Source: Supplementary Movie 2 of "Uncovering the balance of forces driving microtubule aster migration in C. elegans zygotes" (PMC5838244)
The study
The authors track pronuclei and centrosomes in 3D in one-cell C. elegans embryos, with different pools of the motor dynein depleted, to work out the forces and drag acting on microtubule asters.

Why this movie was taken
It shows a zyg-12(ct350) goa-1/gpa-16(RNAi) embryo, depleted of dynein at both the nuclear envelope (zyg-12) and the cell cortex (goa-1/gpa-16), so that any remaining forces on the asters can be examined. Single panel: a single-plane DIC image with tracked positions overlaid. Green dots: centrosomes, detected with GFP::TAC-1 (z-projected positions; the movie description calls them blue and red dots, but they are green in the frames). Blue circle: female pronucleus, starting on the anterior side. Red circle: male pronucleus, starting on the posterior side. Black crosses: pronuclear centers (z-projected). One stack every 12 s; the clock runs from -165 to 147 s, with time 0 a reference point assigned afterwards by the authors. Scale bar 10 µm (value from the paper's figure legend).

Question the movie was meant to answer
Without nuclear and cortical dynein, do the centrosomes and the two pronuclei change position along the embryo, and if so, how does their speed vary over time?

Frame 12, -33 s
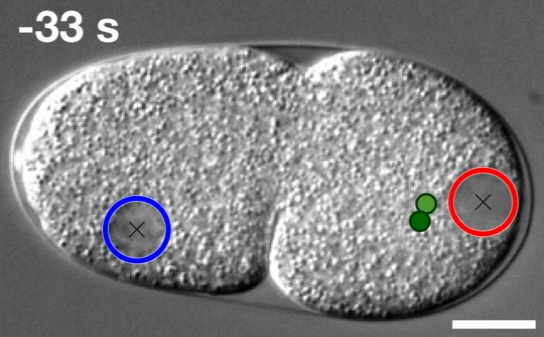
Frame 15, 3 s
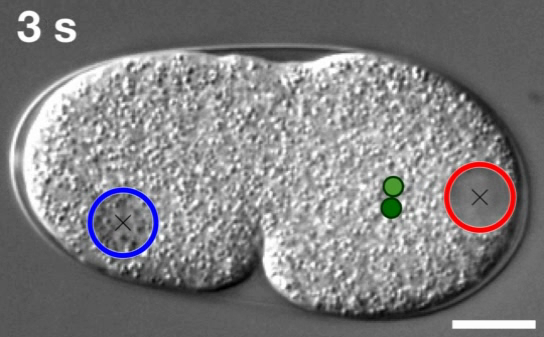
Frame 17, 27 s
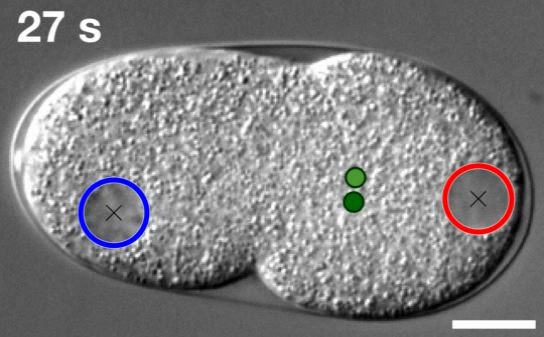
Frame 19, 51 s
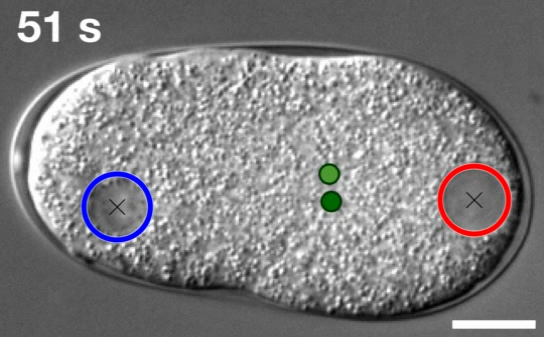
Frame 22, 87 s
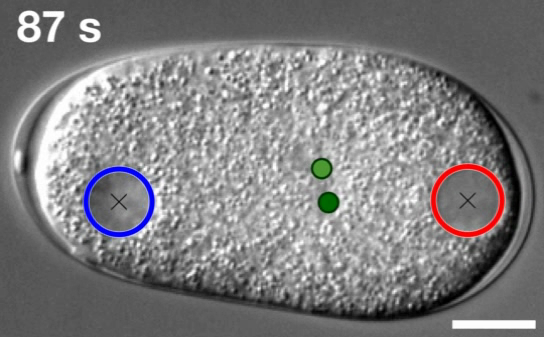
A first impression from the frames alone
The female pronucleus surges away from the asters during their fastest run, possibly carried by a circulation the asters drive. Frames: the female pronucleus drifts slowly posteriorly until about -45 s. It then moves about 3 µm anteriorly and about 2-2.5 µm toward the long axis between -9 and 39 s, as the asters accelerate to and leave their peak of 11-12 µm/min. It reverses by about 0.7 µm between 39 and 51 s, as the asters slow. Earlier notes found granules beside it streaming anteriorly and mid-anterior granules moving posteriorly. Knowledge: cortical flow alone can make a fountain of this kind. Inference: cortical contraction seems to be relaxing then, so a sudden burst of cortical flow is not the obvious cause. Organelles hauled centrally toward the asters could drag fluid posteriorly, and the peripheral return flow could carry the pronucleus anteriorly. The pronucleus would then report the reaction to aster pulling. Furrow relaxation or the change in cell shape is the main alternative.

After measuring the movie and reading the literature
Swirling cytoplasm carries an egg nucleus forward
In one worm egg whose female nucleus cannot hold motor proteins, that nucleus is carried about 3 µm forward by a one-sided swirl of cytoplasm while a deep fold in the egg surface opens out; what drives the swirl, fold or migrating asters, is untested.

Said first: the cause was not tested. There is one embryo, frames are 12 s apart, there is no cortical marker, and my numerical furrow measure failed.

The movement is real. The female pronucleus, which should not anchor dynein here, goes 2.6 µm anteriorly and 2.3 µm toward the axis from -9 to 39 s, then 0.7 µm back. The shell hardly moves and neighbouring granules move with the pronucleus, so advection is the likely reading.

The flow is one-sided. The pronucleus's side of the anterior half runs anteriorly at about 4-6 µm/min, the opposite side posteriorly at 2-5. Rotation is 0.4-1.0 per min over five successive intervals, against -0.04±0.13 otherwise. Velocimetry is noisy: unrelated frames pass about a quarter of vectors and give rotations between -0.64 and 0.87, so no single interval proves it.

Two causes compete. The surge coincides with collapse of the deep lower furrow, judged by eye. The female peaks 12-24 s before the asters and reverses while they still move at 7.4 µm/min. Movie 1 supports furrow or cortex: a gyre of 0.54±0.13 appears while a one-sided furrow closes and asters are slow, and none of that sense later when asters are faster. Against it, Movie 4 loses its furrows without a gyre, Movie 3's gyre outlasts its furrow, and Movie 1 rotates before closure too. Clear coincidence is thus 2 of 4 movies.

For the asters, rotation correlates with aster speed in the main movie (r=0.76, p=0.038) and weakly in Movie 3 (r=0.45, p=0.094), but not in Movies 1 or 4. A symmetric aster fountain would be missed by a rotation measure. I put furrow or associated cortical flow at 45%, asters at 30%. The later reversal fits the anterior edge leaving the shell.

The paper plots the track: in Fig. 2c one female of eight dips at 0-50 s and two step posteriorly, so a push away from asters is not general. Other figures for this genotype concern the asters. Methods take cortical streaming as finished at pronuclear meeting, and a referee's request to measure flow was declined. The nearest opened work is cortex-driven streaming, earlier and modelled as symmetric. What remains new is a late one-sided gyre in one embryo. Scoring step sign against furrow side, in the eight embryos and in nop-1 embryos, would decide.

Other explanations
(1) Asters drive the circulation, about 30%. FOR: rotation vs aster speed r=0.76, circular-shift p=0.038, in the main movie; Movie 3 r=0.45, p=0.094, with its largest rotation at its fastest aster phase; posterior return flow beside the asters at -9 s. AGAINST: Movie 1 r=-0.17 (p=0.83), Movie 4 r=0.01 (p=0.45) with rotation 0.05±0.14 at asters 12.4 µm/min; female leads the aster peak and reverses with asters still fast. A symmetric aster-driven fountain would not register as net rotation, so the Movie 4 null is weak. Mixed-sign female tracks in Fig. 2c are compatible if sign depends on radial position.
(2) Residual streaming or cortical flow unrelated to furrow closure, about 15%: fits early rotation in Movie 1 and the Movie 3 gyre.
(3) Cell-shape change or rounding alone, about 5% for the surge: the anterior edge stays at the shell until 39 s. Good for the reversal.
(4) Roll, focus or circle-placement artefact, about 5%: granules appear over the pronucleus in frames 14-15, so focus may shift; surroundings move with it.
(5) Residual dynein on the female pronucleus: wrong direction.

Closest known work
Nearest opened: PMC4966953 (passages): cortex-driven streaming in C. elegans, 5-7 min before pronuclear meeting, anterior at cortex and posterior in centre, modelled as axially symmetric. Same: cortical-anterior, bulk-opposite flow. Different: here it is late, one-sided in the plane, and coincides with a pronuclear displacement. PMC5838244 (source; passages and figures): plots the track, no flow. PMC5552355 (opened, passages): organelle transport toward centrosomes linked to centring; no counter-flow in passages read. PMC6803361 (abstract only): rotational cortical flow in compressed embryos at cytokinesis. Nazockdast et al. 2017 (flow signatures of centring) known here only through the peer review; not opened. Left as new: one embryo's late one-sided gyre with a displaced pronucleus.

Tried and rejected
Regression of rotation on furrow-gap closure: segmentation too noisy (r=0.24; r=0.00 for female), not used as support; aster term dominates it. Automatic furrow tip at 27 and 51 s spurious. Flow just ahead of the asters: too few vectors. First PIV of other movies gave no output, redone; scale bars of Movies 3 and 4 mis-detected, 88 px set by eye. The general claim 'furrow closure makes the gyre' was dropped: Movie 4 speaks against it and Movie 3 is ambiguous. 'Not driven by asters' was also dropped: the main-movie correlation favours asters.

